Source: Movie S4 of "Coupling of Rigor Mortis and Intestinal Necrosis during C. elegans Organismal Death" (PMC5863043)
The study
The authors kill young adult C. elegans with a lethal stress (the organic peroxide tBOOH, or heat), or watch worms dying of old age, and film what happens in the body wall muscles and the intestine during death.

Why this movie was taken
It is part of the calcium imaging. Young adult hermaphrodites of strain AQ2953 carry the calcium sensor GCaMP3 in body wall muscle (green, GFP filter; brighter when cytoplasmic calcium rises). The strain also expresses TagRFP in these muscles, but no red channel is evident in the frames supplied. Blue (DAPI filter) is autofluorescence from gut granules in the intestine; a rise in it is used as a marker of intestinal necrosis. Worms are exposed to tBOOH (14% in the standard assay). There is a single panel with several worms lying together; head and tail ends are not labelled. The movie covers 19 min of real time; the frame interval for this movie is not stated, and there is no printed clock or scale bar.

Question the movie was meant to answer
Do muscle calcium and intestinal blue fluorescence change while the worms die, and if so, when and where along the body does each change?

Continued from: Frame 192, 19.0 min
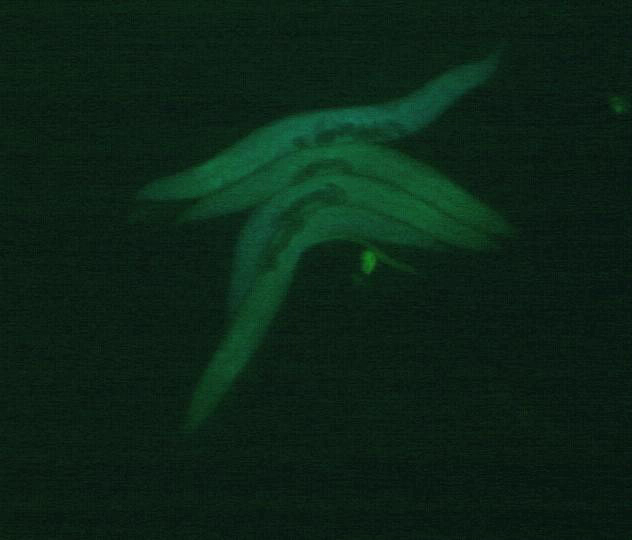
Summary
Body wall muscle normally holds cytoplasmic calcium low between contractions, and intestinal cells keep their fluorescent material in intact granules. Under tBOOH, both controls failed in sequence. Muscle GCaMP3 first faded as movement waned, then rose at the probable heads from about 1.3–1.7 min and travelled tailward. The bodies shortened as it did: the upper worm fell to about 76% of its 1.4 min length by 6.9 min, its tail pulled in well before tail calcium rose. Gut-granule fluorescence rose in the anterior intestine of one worm by about 3.2 min and of all four by 3.9, then spread backward unevenly, probably by granule rupture relayed between gut cells. Muscle calcium reached the tails at about 6.0–6.9 min, and hind guts brightened mainly between 7.2 and 9 min. Heads re-extended from about 4.5 min and tails from about 7.8. A diffuse GFP-filter signal appeared along each gut as it necrosed and stayed level from about 9.5 min, while gut fluorescence dispersed or faded.

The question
Yes, both change, and the movie answers when and where clearly for these four worms, though head and tail are inferred from anatomy. Muscle calcium rises first, from the head (1.3–2.6 min), reaching the tail at 6.0–6.9 min. Gut fluorescence follows from the anterior intestine (3.2–3.9 min; well advanced at 5.1) to the hind gut (7.2–9 min), then declines through 19 min. Causation is answered only partly at best. Muscle led locally, but the gap varied, and tail muscle calcium started no gut front there. Gut calcium was not reported (in other work it rises from front to back under tBOOH, PMC3720247), images are about 18 s apart, and there is no untreated control or exact time of death.

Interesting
First, tail calcium in the inner, outer and upper worms rises while muscle ahead of it is still dim (6.0–6.6 min), but in the lower worm the bright strip runs on from the anterior wave. Oxidant might enter posteriorly, or the wave might skip cells. Low to moderate confidence in a separate start; focus could hide a link. Faster confocal imaging of all four strips, using TagRFP as a reference, and tBOOH applied to one end would test this.

Second, the body shortens, then lengthens as GCaMP3 falls, suggesting contraction followed by passive recoil. Sure of the length change, less of its cause. Length could be tracked against GCaMP3/TagRFP ratio, with muscle contraction blocked or the cuticle punctured; whether blocking contraction also delays anterior gut necrosis would test a mechanical trigger.

Third, the GFP-filter signal rises in step with the gut's blue but does not fade with it. It could be green autofluorescence from dead gut or GCaMP3 leaking from muscle. Sure of the timing, unsure of the source. Worms without GCaMP3, and the TagRFP channel, would separate these.

Fourth, an embryo outside the adults flickers throughout, while dark midbody tissue, probably eggs, excludes the diffuse signal. Eggshells may delay tBOOH entry, leaving embryos alive. Low confidence, since focus and identity are uncertain. Brightfield imaging, hatching after washout and permeabilized eggshells would test it.

